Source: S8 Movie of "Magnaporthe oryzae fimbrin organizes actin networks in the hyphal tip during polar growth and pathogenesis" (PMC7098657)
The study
The authors use Airyscan confocal live imaging, a fimbrin gene (MoFim1) knockout and gene silencing to ask how the actin cytoskeleton is arranged in fungal hyphae, and what the actin cross-linking protein MoFim1 does in growth and rice infection.

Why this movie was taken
It is part of the localization work, here for a hypha inside rice leaf sheath tissue. The fungus is the Mofim1 knockout expressing Lifeact-GFP (green, labels filamentous actin) and MoFim1-mCherry (red, fimbrin under its own promoter). Three panels side by side: left Lifeact-GFP, middle MoFim1-mCherry, right merge (overlap appears yellow). White arrows in the middle panel mark the rice cell wall, faintly visible in red. The red arrow in the left panel marks the spot of reference when imaging starts. The clock (min:s) runs from 0 to 10:37.6 over about 98 frames, about 6.6 s apart if evenly spaced. Scale bar 5 µm.

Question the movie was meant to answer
Where are actin and MoFim1 in a hypha inside rice tissue, how do their distributions compare, and do they change over time?

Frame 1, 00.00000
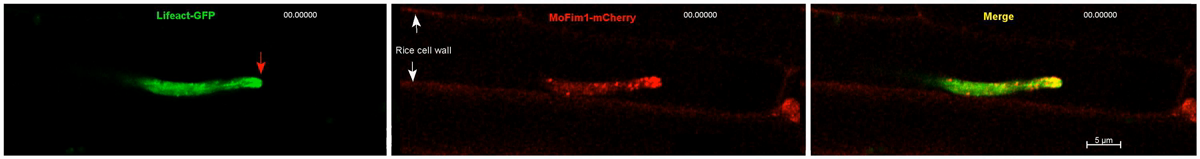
A Magnaporthe oryzae hypha lies inside rice leaf sheath tissue, between faintly visible plant walls, and its actin is already strongly polarised toward one end. Filamentous fungi grow by tip extension: vesicles deliver membrane and wall-building enzymes to the apex, actin cables guide the final stretch of that delivery, and cortical actin patches drive endocytosis that recycles membrane just behind the tip. Fimbrin cross-links actin filaments into tight arrays, and in yeasts and other filamentous fungi it concentrates in endocytic patches. Because this strain lacks its native MoFim1 gene, the MoFim1-mCherry expressed from its own promoter should be its only fimbrin, so the movie can ask where fimbrin joins the Lifeact-labelled filaments and whether that arrangement lasts.

At time zero, both markers pile up in a cap filling the last 1–2 µm of the hypha, at the reference arrow. Farther back they diverge: MoFim1 sits in discrete spots, probably patches, whereas Lifeact is more continuous, which may include unbound probe as well as filaments. The apical cap suggests a tip equipped to grow, but one frame cannot show extension. The overlap there is bright enough to hide any finer separation of the two proteins. The fading rear probably leaves the focal plane.

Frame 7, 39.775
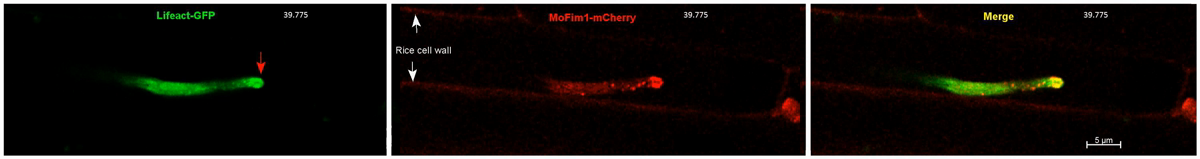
The hypha keeps its apical actin cap while remodelling the arrays around it. MoFim1 spots behind the tip change position and number between successive 6.6 s frames, too fast to follow individually. That fits endocytic patches assembling, moving and dissolving; in the filamentous fungus Aspergillus nidulans, fimbrin stays on each patch for only 12–14 s [PMC12422587]. Some spots could instead be drifting through the focal plane.

During the first 20 s, Lifeact also marks thin lengthwise streaks reaching toward the cap with little MoFim1 on them, probably actin cables. They then fade, but the whole stretch 4–7 µm behind the tip loses about 40% of its Lifeact signal by 0:33 while the broad rear does not, so this part of the hypha is probably leaving the focal plane as well as changing its cables. MoFim1-rich spots stay visible there. By about 27 s, the densest overlap has drawn into a shorter cap, and by 33–40 s MoFim1 there is brighter around the edge than in the middle, suggesting fimbrin binds mainly cortical actin.

The tip edges forward about 0.2 µm past its reference point. The drift is steady but near the resolution limit, so growth is likely, not yet proven.

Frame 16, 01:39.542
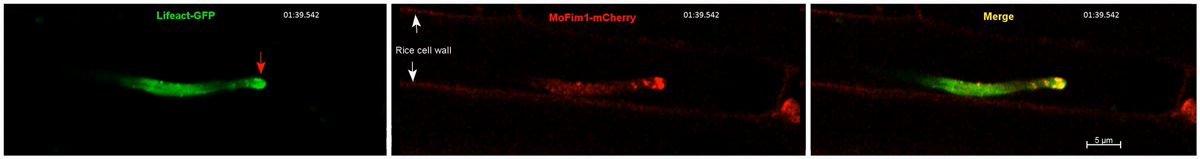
The hypha is probably extending slowly: its tip has moved roughly another 0.4 µm past the reference arrow in 60 s while the rice walls stay put, which argues against whole-sample drift. The actin cap has moved forward with the tip, as expected if actin is continually rebuilt at the newest surface.

Within that stable zone the parts turn over. MoFim1 spots strung along the narrow region behind the tip at 40–53 s are mostly gone by 1:20, when the brightest spots cluster within 2–3 µm of the apex. A few reappear farther back. Lifeact in the same narrow stretch keeps dimming too, while the broad rear does not, so the thinning is probably in part that stretch sinking out of focus and cannot be read simply as loss of endocytic patches. Lifeact streaks return from about 1:06, running lengthwise into the cap with little matching MoFim1, which strengthens the cable interpretation.

The MoFim1-bright cap edge noted earlier does not persist: the cap alternates between compact and separate spots, so it may be a changing cluster of patches.

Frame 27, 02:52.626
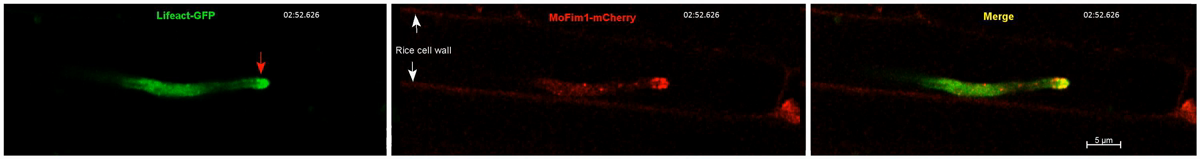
The hypha keeps extending: the tip advances roughly another 0.4 µm in 73 s against stationary rice walls, about 0.3 µm/min, close to its earlier pace. Three intervals of similar forward movement make growth the best reading, and the cap again travels with the apex instead of staying at the reference arrow.

MoFim1 spots keep turning over inside this advancing zone. They crowd the cap at 1:53, spread into a cluster 1–2 µm behind it by 2:13, and largely give way to a compact cap by 2:26. By 2:53 a few isolated spots dot the narrow region and the broader rear, so patch formation is biased toward the tip, not confined to it. This probably reflects endocytosis recycling membrane near the site of secretion.

Lifeact streaks behind the cap at 2:26, and along the flank of the broader region at 1:53 and 2:39, carry little MoFim1, again suggesting that fimbrin favours patches over cables.

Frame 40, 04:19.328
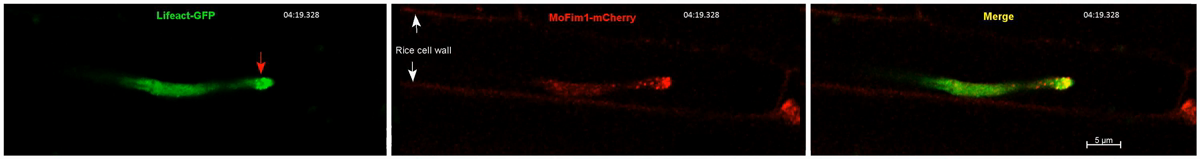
The hypha keeps growing, and its actin cap still moves with it: the tip gains about 0.5 µm in 87 s against fixed rice walls. That is about 0.36 µm/min, the same pace as before within error, and the advance is gradual, with no pause or jump.

Fimbrin turnover is easiest to see in and just behind the cap. MoFim1 lines one flank at 3:06, breaks into separate spots by 3:19, sits mostly close behind the cap at 3:33, and by 4:19 forms a loose row 3–5 µm behind the apex. Its densest zone nevertheless stays about 0.6–1 µm from the apex. Slowly growing Neurospora germlings likewise carry fimbrin patches as an apical cap, and shift them into a subapical collar when they grow several times faster [PMC12387980]; this slow hypha resembles the cap state. The narrow stretch behind the cap is faint in both markers for much of the interval, probably out of focus, so patches there may be missed.

The foremost rim often shows Lifeact with less MoFim1, at 3:06 and 4:19 for example, so actin at the extreme apex may be fimbrin-poor, perhaps serving secretion. The gap is only about 0.1–0.2 µm, however, and MoFim1 repeatedly dominates one side, so a slight offset between channels could produce some of this separation.

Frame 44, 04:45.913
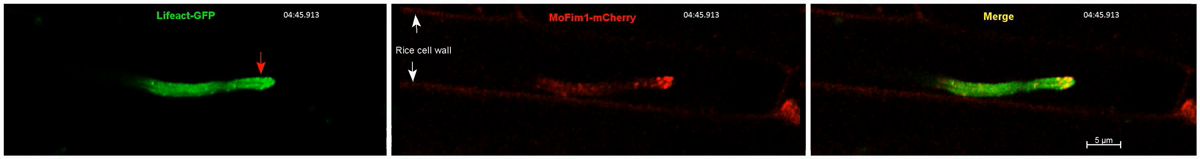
The hypha's subapical actin becomes visible almost all at once. Through 4:39 Lifeact is faint in the stretch linking the cap to the rear, but by 4:46 it is about three times stronger there, with lengthwise streaks running into the cap. Actin cables could have assembled within one 6.6 s interval, but the diffuse signal rises too and the far rear dims at the same moment, so the hypha probably tilted or shifted in the focal plane. This supports the view that the narrow stretch had been drifting out of focus.

MoFim1 does not rise to match Lifeact: only a short row of spots and weak signal appear behind the cap, so the newly visible streaks are fimbrin-poor, again like cables. At the apex, MoFim1 is compact at 4:26, then lies along both flanks with a dimmer centre at 4:39, consistent with cortical patches. The tip edge moves about 0.3 µm over these 27 s, but about half of that comes in the same 6.6 s step as the focal shift, so it cannot be read as faster growth.

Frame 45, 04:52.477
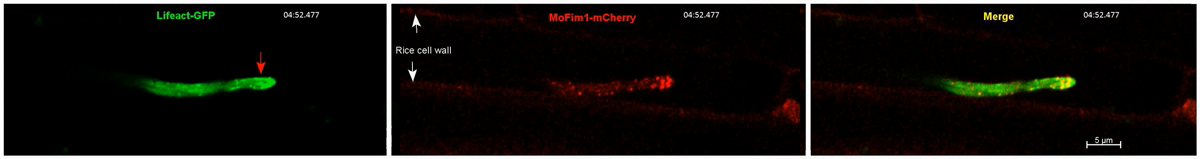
The hypha now shows MoFim1 spots along much of its visible length, not only around the tip. In one 6.6 s step, single spots appear along both edges of the stretch behind the cap, and a row of about three lines one flank of the broader rear, roughly 9–11 µm from the apex. Patches could assemble that fast, but so many appearing together, while the rice wall beside the hypha blurs and spreads, points to a further focal shift that brings cortical patches already present into view.

Fimbrin patches therefore probably occupy a long stretch of cortex, with the brightest still crowded at the tip. There the compact cap resolves into two short crosswise clusters, supporting a cap built of closely packed patches. Lifeact remains more continuous between the spots, so the cable interpretation stands. The Lifeact edge moves forward slightly again, by about 0.1 µm, a step more easily explained by refocusing than by growth.

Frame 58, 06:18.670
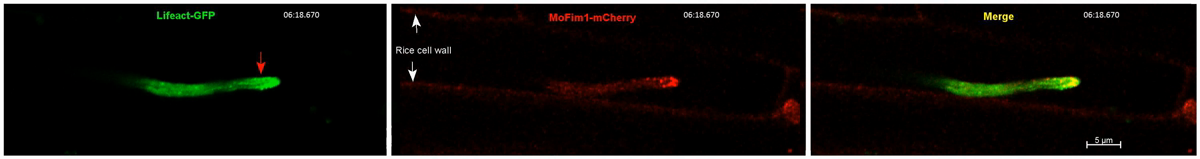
The hypha keeps extending while fimbrin patches are repeatedly rearranged in and behind its cap. The apex gains about 0.6 µm in 86 s (roughly 0.4 µm/min), with no jump, and the actin cap moves with it. A slight bulge on one flank gives the clearest sign of where the cell grows: it stays in place against the rice tissue while the apex draws away from it, from about 2 µm to 2.5 µm ahead, so new surface is added at the tip and the hypha is not simply sliding forward.

MoFim1 forms a crosswise band about 1 µm behind the apex at 5:06, spreads as separate spots over several micrometres by 5:19, lines both flanks at 5:32, and gathers into one dense cluster at 6:05 that loosens by 6:19. This fits an apical cap of endocytic patches that turn over while their place relative to the tip is held. Lifeact now leads MoFim1 at the apex by about 0.25 µm on average, roughly twice the earlier gap, but it varies from almost none to about 0.4 µm, so a fimbrin-poor apical pool remains tentative. The persistent MoFim1 fringe on one flank still suggests some channel offset.

At 6:05 and 6:19, parallel Lifeact streaks enter the cap with little MoFim1, like cables. Spots farther back thin out by 6:19, but the rice wall sharpens too, so refocusing may contribute.

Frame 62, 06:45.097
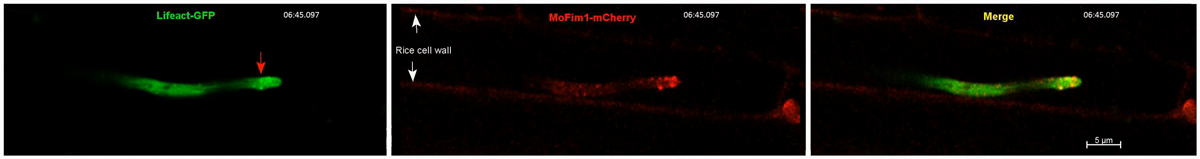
The hypha keeps replacing fimbrin patches around its cap. At 6:25, MoFim1 resolves into separate spots, including a bright one on the cap's flank where Lifeact also peaks, showing the two markers together on a single cortical patch. That flank still carries an elongated patch at 6:32, has lost it by 6:38, and has a bright spot again at 6:45. Loss and return within about 13 s each fit short-lived endocytic patches, although identity between frames is uncertain. MoFim1 spots also appear along the rear flanks at 6:25 and soon thin out.

A Lifeact streak with little MoFim1 runs into the cap at 6:25–6:32, like a cable, then fades. The whole stretch behind the cap dims with it, so focal drift is more likely than cable disassembly alone. Lifeact still leads MoFim1 at the apex by about 0.3 µm in these frames, so the thin fimbrin-poor rim continues here, close to the resolution limit. The tip gains at most 0.2 µm, compatible with continued slow growth.

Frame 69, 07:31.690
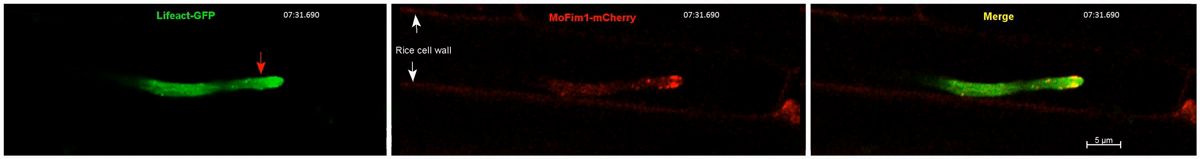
The hypha's clearest isolated actin patches now appear well behind the cap, and several carry both markers. At 6:58, Lifeact forms discrete spots about 6 µm from the apex and on the broader rear; at 7:31, it forms two or three about 5–7 µm back, where MoFim1 spots lie at roughly matching positions. Such pairing fits fimbrin cross-linking the actin of individual endocytic patches, away from the crowded cap. No spot can be traced between these times, and the far rear dims as the subapical stretch brightens at 6:58 and 7:31, so refocusing probably exposes some patches.

Around the tip, MoFim1 is dense at 7:05, spreads as separate spots over about 3 µm by 7:18, then compacts again by 7:25, another cycle of patch rearrangement without a lasting trend. The tip gains about 0.4 µm in 47 s, near 0.5 µm/min, so growth is at least as fast as before. The flank bulge again stays where it was and now lies about 3 µm behind the apex.

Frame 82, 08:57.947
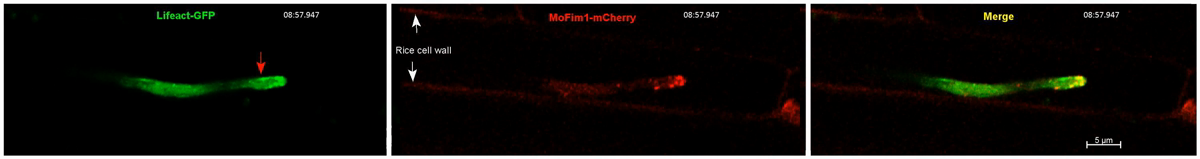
The hypha keeps adding new apex, with its actin cap keeping pace, while fimbrin patches appear and vanish along several micrometres of cortex behind it. The tip gains about 0.4 µm in 86 s, bringing total advance to roughly 3.5 µm since the start. That is about 0.26 µm/min, slower than in the previous minutes, and over the last 15–20 s the apex barely moves.

Behind the cap, MoFim1 spots sit on both edges of the narrow stretch at 7:45. At 8:11 a cluster about 5–8 µm from the apex overlaps local Lifeact peaks, as expected for fimbrin-cross-linked endocytic patches. Most have gone by 8:31. Single MoFim1 spots then appear about 6–7 µm back at 8:44 and about 10 µm back at 8:58, with little Lifeact of their own. These may be late patches, or patches that moved between sequentially recorded channels; they need not be the same patch travelling.

Within the cap, MoFim1 is dense at 7:58, looser at 8:11, forms two short flanking rows at 8:31 and compacts by 8:44. The pattern fluctuates around a persistent tip-biased arrangement.

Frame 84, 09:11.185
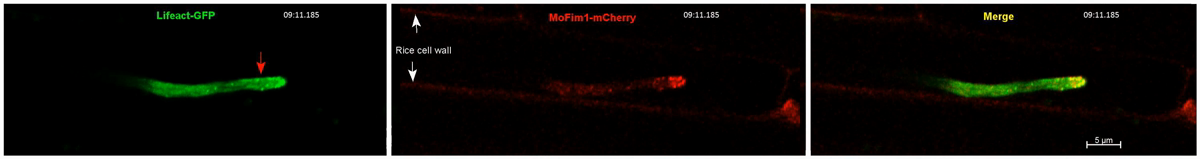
The hypha's subapical actin shows both of its forms at once. Between 9:04 and 9:11, Lifeact brightens along the whole stretch behind the cap, resolving lengthwise streaks, probably cables, and discrete spots about 3–11 µm from the apex, some on the edge near the cap. These spots look like endocytic patches. The far rear dims in the same 6.6 s step, as at 4:46, so another focal shift is more likely than sudden assembly along the whole stretch. MoFim1 does not brighten to match: it stays weak and speckled there, and the streaks again carry little of it. Not every Lifeact spot has a clear MoFim1 partner, perhaps because patches differ in age or moved between channels.

At the tip, MoFim1 changes from separate spots trailing the apex at 8:58 and 9:04 to a tighter cluster by 9:11, repeating the earlier rearrangement, although refocusing may contribute. The tip does not measurably advance, as expected over 13 s at its earlier slow rate.

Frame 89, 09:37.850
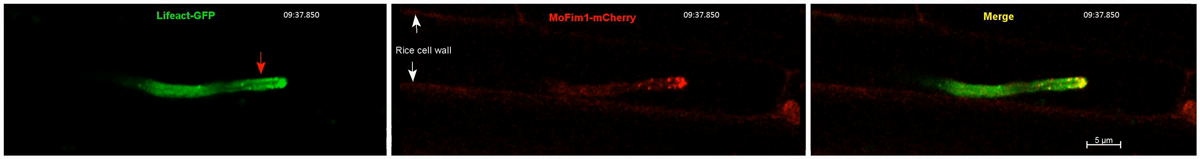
The hypha's fimbrin patches are splitting, scattering and regrouping around a cap that stays at the tip. The MoFim1 cap is about 2 µm deep at 9:11, separates by 9:24–9:31 into two clusters either side of a dimmer centre, then fuses by 9:38 into a denser mass in the last 1–1.5 µm. MoFim1 now reaches within about 0.1 µm of the Lifeact edge, so the thin fimbrin-poor rim of the faster-growing minutes has nearly gone.

On one flank about 3 µm back, a Lifeact spot with little MoFim1 at 9:11 gives way by 9:17 to one with stronger MoFim1. This could be one patch gaining fimbrin after its actin assembles, though its identity is uncertain. A strong double-labelled spot appears nearby at 9:31, and by 9:38 spots extend to about 7 µm, consistent with cortical endocytic patches. MoFim1 spots about 17 µm back appear only at 9:24; focus may contribute. The tip advances only about 0.15 µm, most of it after 9:24, so growth remains slow.

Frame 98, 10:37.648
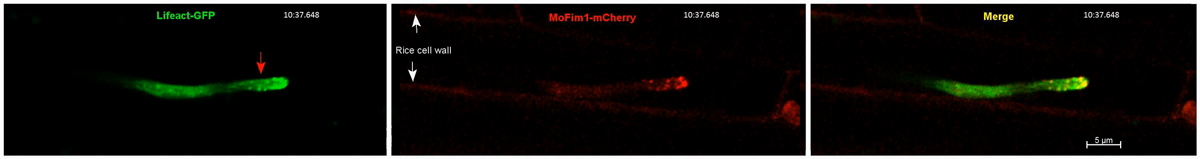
The hypha ends the movie with its tip-biased actin arrangement intact, but growing more slowly: over 60 s the apex gains about 0.2 µm. Since about 7:30 it has averaged roughly 0.22 µm/min, about half the 0.43 µm/min before, so this is probably a real slowing that began earlier, not a lull confined to the last minute. The flank bulge, still fixed in the tissue, now lies almost 4 µm behind the apex.

Fimbrin patches keep turning over regardless. MoFim1 spots trail to about 7 µm behind the apex at 9:51 and gather into a row along one flank by 9:58. At 10:04–10:11 both markers draw into one dense knot in the last 1–1.5 µm, while a new row of MoFim1 spots lines one flank out to about 9 µm at 10:11. Spots sit 2–5 µm back again by 10:38. Several flank spots carry both markers, notably at 9:38, 9:58 and 10:38, as expected for cross-linked endocytic patches. At 9:58, fine Lifeact streaks in the narrow stretch carry little MoFim1, again like cables.

Across the movie, fimbrin thus tracks patch actin near the tip more closely than cables, in an arrangement that persists while its parts are replaced. MoFim1 fades overall by about half, probably through bleaching, while Lifeact does not. Live positions alone cannot show that fimbrin is required for it.

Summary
The hypha grows by tip extension inside rice tissue and keeps its actin concentrated at the growing end while replacing the parts. At 0:00 Lifeact and MoFim1 share a cap in the last 1–2 µm. The cap then moves with the tip, past the fixed reference arrow and stationary rice walls. The apex advances about 3.8 µm in all, at roughly 0.4 µm/min until about 7:30 and about 0.2 µm/min afterwards. A flank bulge stays fixed while the apex leaves it behind (about 2 µm at 5:20, almost 4 µm at the end), so new surface is added at the tip.

MoFim1 alternates between compact clusters (2:26, 6:05, 9:38, 10:04) and separate trailing spots (0:00, 4:19, 8:58, 10:38), many changing between 6.6 s frames. This fits endocytic patches that assemble and dissolve near the tip, where membrane delivered by secretion is probably recycled. Lifeact also marks lengthwise streaks, probably actin cables, with little MoFim1 (1:06, 2:26, 9:58); in fission yeast, competition with tropomyosin helps sort fimbrin to patches [PMC5404920]. The subapical stretch fades slowly from 0:00 to about 3:40 and brightens abruptly at 4:46, 7:31 and 9:11, mostly through focus, so spot losses and appearances there are not simply turnover.

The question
The movie answers this partly. Where the proteins lie is clear: both concentrate in the apical cap, as 0:00, 2:53, 6:19 and 10:38 show, with MoFim1 densest about 0.6–1 µm from the apex. They overlap there and on some flank spots (6:25, 7:31, 9:31). Farther back they diverge, MoFim1 being mainly punctate and Lifeact more continuous, with fimbrin-poor streaks. Change over time is also clear near the tip: spots rearrange while the polarised pattern persists and advances. Less certain are individual patch lifetimes, the order in which actin and fimbrin arrive, and rear changes, because of focal drift, frame interval, possible channel offset and the loss of about half the MoFim1 signal, probably by bleaching. One hypha, without a fimbrin-free comparison, cannot show MoFim1's function.

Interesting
1. MoFim1 here forms an apical cap, not a separate collar. In a wider vegetative hypha with the same markers from the same study, growing near 1 µm/min, it peaks about 3 µm behind the apex. Neurospora germlings carry a fimbrin cap at about 0.26 µm/min and a subapical collar at about 1.75 µm/min [PMC12387980], so slow growth in rice may keep patches in the cap state. Confidence is moderate for the position, low for the cause, since the hyphae also differ in width. Test: many hyphae in rice and in culture, relating patch position to tip speed and to a vesicle marker.

2. Lifeact leads MoFim1 at the apex by about 0.13 µm at first, 0.25 µm between 4:46 and 7:31, and 0.05 µm at the end, roughly following growth speed. Faster secretion could push patches back from the apex. Confidence is low, because the gaps are below resolution and focus shifts. Test: simultaneous two-channel imaging with bead registration, adding exocyst or formin markers.

3. A flank spot is Lifeact-rich at 9:11, with stronger MoFim1 at 9:17, while some MoFim1 spots lack clear Lifeact (8:44, 8:58). Fimbrin might join patches after actin and outlast detectable Lifeact. Confidence is low. Test: subsecond imaging of single patches with Arp2/3 or coat markers, then patch lifetimes and FM4-64 uptake with and without MoFim1.

